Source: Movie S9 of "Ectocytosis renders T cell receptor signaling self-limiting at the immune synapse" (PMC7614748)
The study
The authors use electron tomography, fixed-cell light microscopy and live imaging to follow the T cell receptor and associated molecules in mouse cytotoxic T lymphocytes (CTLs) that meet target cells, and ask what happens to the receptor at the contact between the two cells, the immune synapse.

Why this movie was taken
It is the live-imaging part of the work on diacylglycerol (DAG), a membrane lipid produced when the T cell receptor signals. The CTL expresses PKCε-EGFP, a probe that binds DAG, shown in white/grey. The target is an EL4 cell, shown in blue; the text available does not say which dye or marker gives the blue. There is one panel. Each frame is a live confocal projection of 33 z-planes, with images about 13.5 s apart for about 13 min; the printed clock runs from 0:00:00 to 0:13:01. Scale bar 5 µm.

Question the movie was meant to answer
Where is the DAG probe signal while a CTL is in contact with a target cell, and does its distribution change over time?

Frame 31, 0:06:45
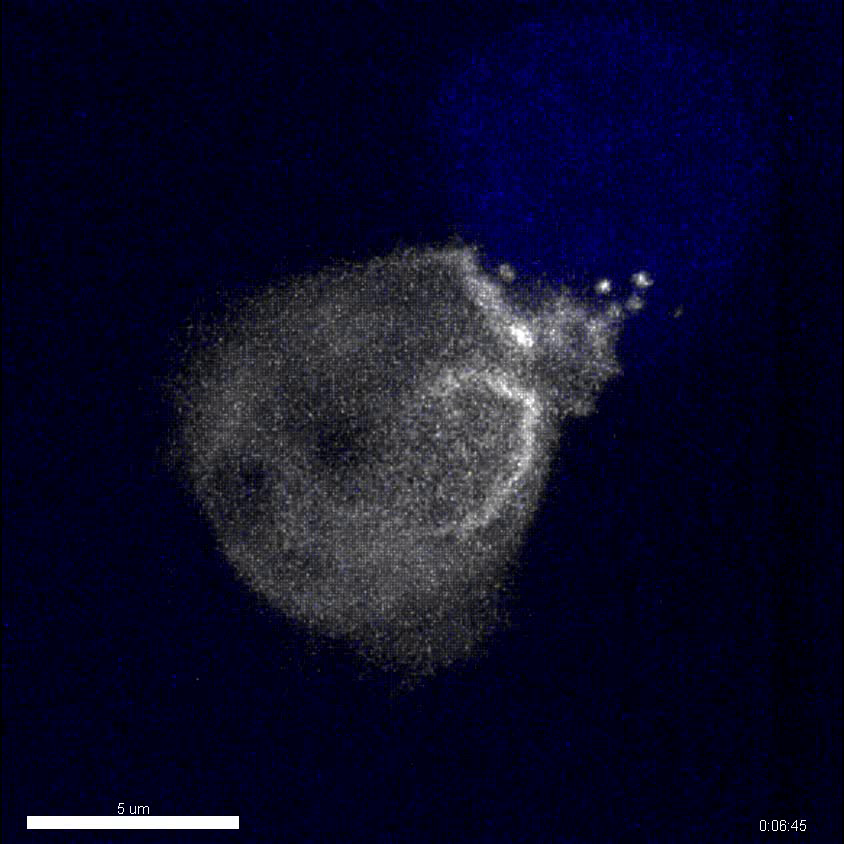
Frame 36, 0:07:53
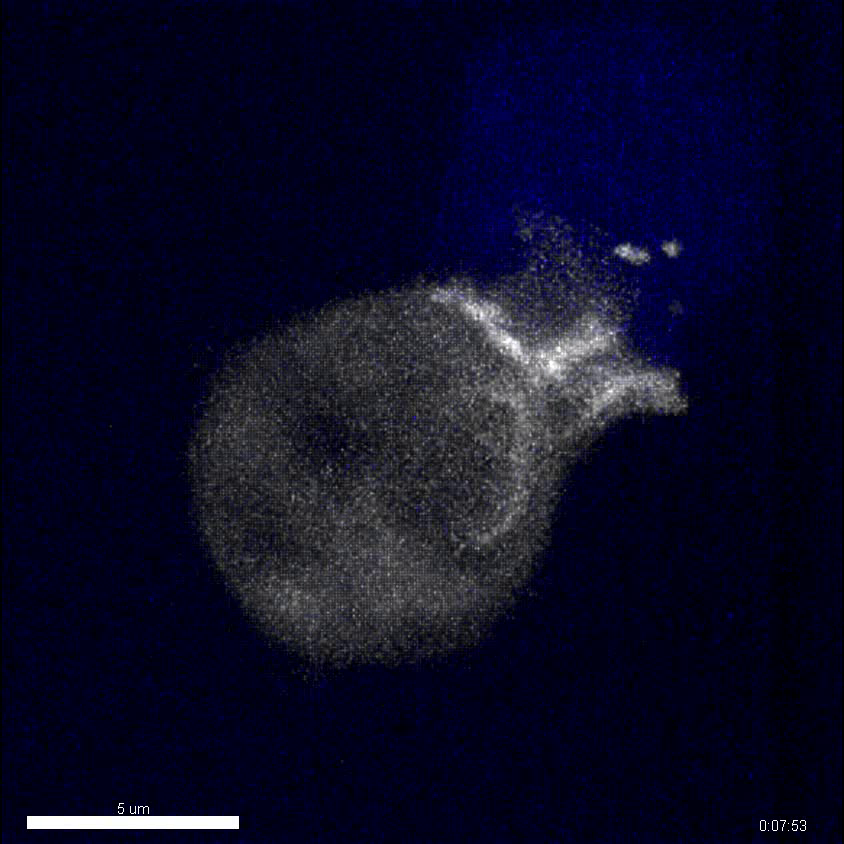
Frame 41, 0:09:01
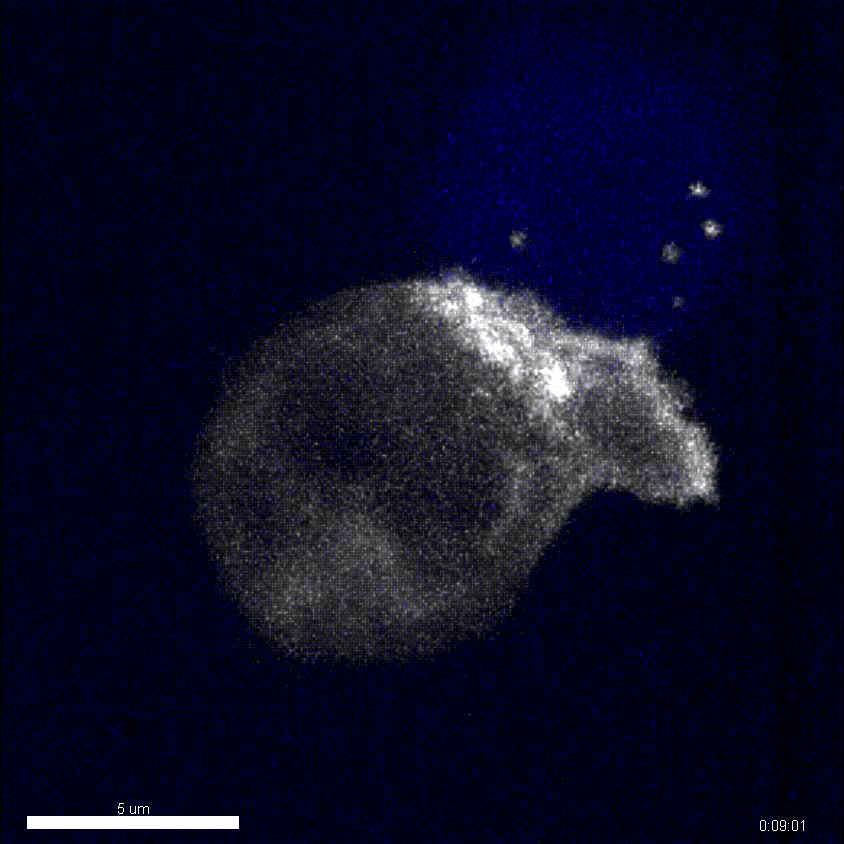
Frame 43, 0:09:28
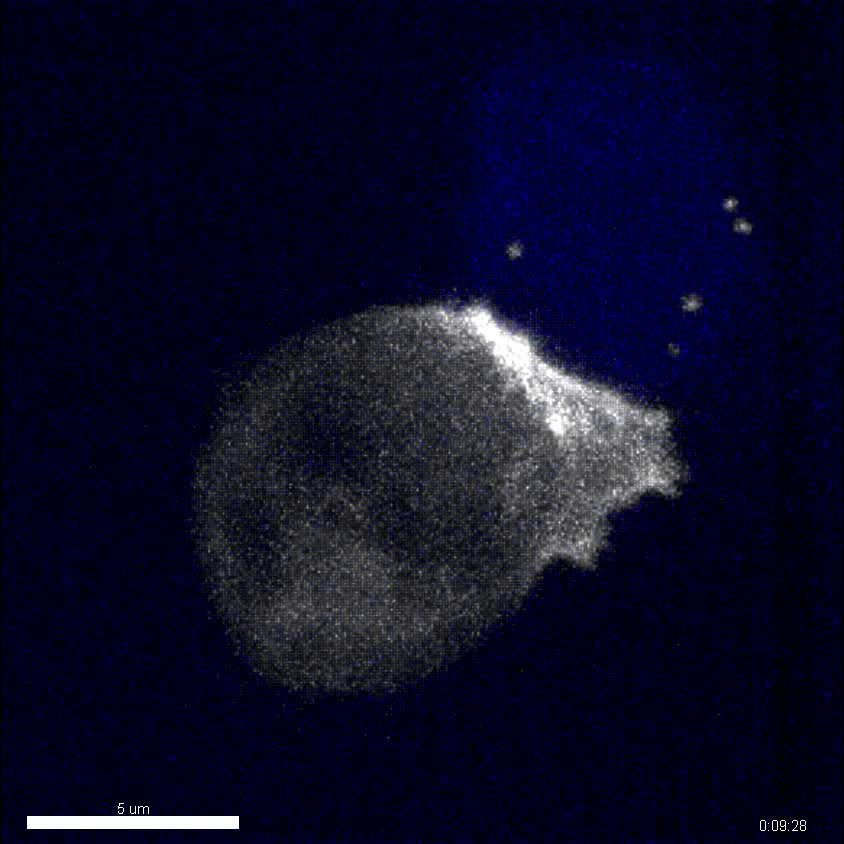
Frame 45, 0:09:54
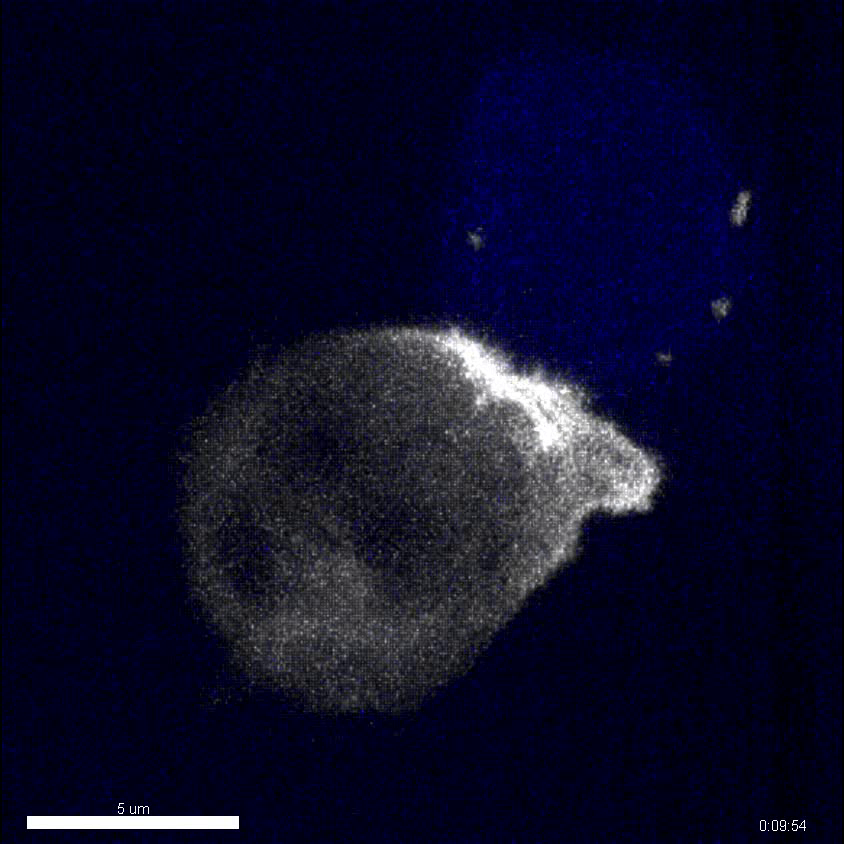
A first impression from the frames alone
Synaptic DAG falls almost to background, then recovers on the same target after the CTL spreads again. Seen: the bound probe falls to a thin dim line near 5:52, a sheet spreads over the target from 6:32, and a thick probe-rich band is present by 9:01 and persists to the end. Whole-cell signal falls little during the first loss, which argues against bleaching. Inference: loss of DAG need not end the encounter; fresh receptors or fresh contact area may restart signalling after a self-limited first round. If shedding or DAG removal ends signalling, this cell shows that the end can be reversed within about three minutes. Folded membrane adds an unknown share of the recovery, especially at 8:33-9:28.

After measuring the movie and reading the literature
Killer T cell signal fades, then returns
In the one killer T cell that could be examined, the probe for a signalling lipid faded from the membrane facing the target over about four minutes and then partly or fully returned within about four minutes on the same target as the cell spread new membrane over it; whether receptor signalling restarted was not tested.

What cannot be tested comes first. There is one cell (1 of 1 supplied movie), no membrane marker and no calcium or receptor signal. The return of the DAG probe is seen; its cause is not.

The probe is bright at the contact when the movie starts. Between about 1:30 and 5:52 it drains away: excess at the front falls from about 19% to 2% of the cell's signal, leaving a thin line still 2.3 times cytosol. From 6:18 a thin sheet spreads over the target, and the flat contact brightens mainly between 7:30 and 9:00. The band then lasts to the end. How complete the return is depends on the ruler: 64-75% of the first band with fixed thresholds, 105% after scaling to total signal, with the first band clipped by display saturation.

Is this probe binding or merely folded membrane? Cytosol rises from 59 to 72 during the fall and ends at 44 after the recovery. From 5:52 to 9:01, signal lost outside bright membrane about equals that gained in it. The smoother later band still carries about three times the trough's signal. Target blue and shed vesicles do not brighten, so gain or focus is unlikely. Two results speak against a simple swap: cytosol falls about a minute before the front gains, and at 8:06 only half the lost signal is found in bright membrane. I put true renewed binding at 0.75.

Receptor restart is weaker, about 0.4. In movie S8 the same probe reaches the same 22% at a ruffling edge with no target when DAG is supplied by light, with a smaller cytosol drop. In S9 a probe-rich arc appears away from the target before the contact recovers. DAG or probe concentrated by protrusion remains a serious rival.

The source paper's Fig. 5C shows the fall without comment; its last panel matches 6:05, at the trough. The return is in the movie alone, and the text uses the movie to show ectosomes leaving. The nearest paper I opened, PMC6162341, reports DAG gone by 4:24 and actin and PI(4,5)P2 back near 8:27, with PLCg1 fading as actin returns. What is left as new is a broad second DAG-probe band on the same target, in one cell; that paper's videos were not opened.

This does not contradict shedding. It raises the question of whether a self-limited signal can restart on the same target. The paper's other five movies, scored for second peaks, would show whether it recurs; a membrane marker and calcium reporter would show whether it is signalling.

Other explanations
(1) Folded membrane, no added binding. For: visible folds at 8:33-9:14; width doubles then shrinks; no membrane marker; the lag of front gain behind cytosol loss means the cytosol drop is not tightly tied to it. Against: smoother late band stays about 3x trough; cytosol ends a third lower. Sole cause 0.18; contributor at 8:33-9:28 0.8.
(2) DAG or probe concentrated by protrusion without renewed TCR triggering. For: in S8, without a target, uncaged DAG takes probe to a ruffling edge at 22% excess, the same size, then to 8%; a probe-rich arc appears away from the blue target during the trough. Against: S8's DAG came from uncaging; S9 needs another source. 0.35. Note S8 cytosol fell only about 13% (34 to 29.7, frames 16-28) while excess rose to 22%, so a large cytosol drop is not required for such a band and its size in S9 is not fully explained.
(3) Tilt, cell shape or z-loss: total dips at about 8:06 and projected area grows 73 to 80 um2. Could explain part of the early cytosol fall; main cause of the return 0.07.
(4) Bleaching, gain, focus: blue and vesicles do not rise with the band. Main cause under 0.03; bleaching contributes to low late cytosol.
(5) Different target: blue area shrinks 130 to 51 um2 in 108 s, so an early second contact is possible; one blue cell is continuous from about 1:35, another enters only at about 12:08. 0.05.

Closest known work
PMC6162341 (opened; nearest): same group, CTLs on EL4-blue with EGFP-PKCg-C1; DAG at 0:42, undetectable by 4:24; PI(4,5)P2 and actin recover about 8:27; PLCg1 fades as actin recovers, with small PLCg1 puncta re-appearing as CTLs dissociate. Same: DAG loss at a maintained contact, later actin/PI(4,5)P2 return. Left as new: a broad second DAG-probe band on the same target in one cell. I did not open its videos or Table S1, which might show it.
PMC7614748 (source, opened): same movie; figure shows the fall, not the return.
PMC4448150 (opened): synaptic actin loss and recovery, a second vesicular TCR delivery about 6 min, distal lamellipodium on leaving; no DAG.
PMC6499072, PMC6608937, PMC6470250, PMC7049817: not opened, openings only.

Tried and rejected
A check returned nothing; rewritten as a check. 'Near its first level' and 'equally large' from my first version withdrawn: fixed thresholds give 0.64-0.75. Simultaneous cytosol-membrane exchange tested by lag and NOT supported (peak at about 5 frames). Contact length as driver: r 0.18 (fall) and -0.65 (recovery), against 'more contact length gives more DAG', but edges are dim. New shedding burst: none clear; count 1-8 in 2:15-4:32, about 5-7 in 8:33-12:35, 9 faint at 13:01. Gain, bleaching and repeated frames rejected as the cause of the return. Nine literature searches found no second DAG wave, mostly from abstracts and openings.

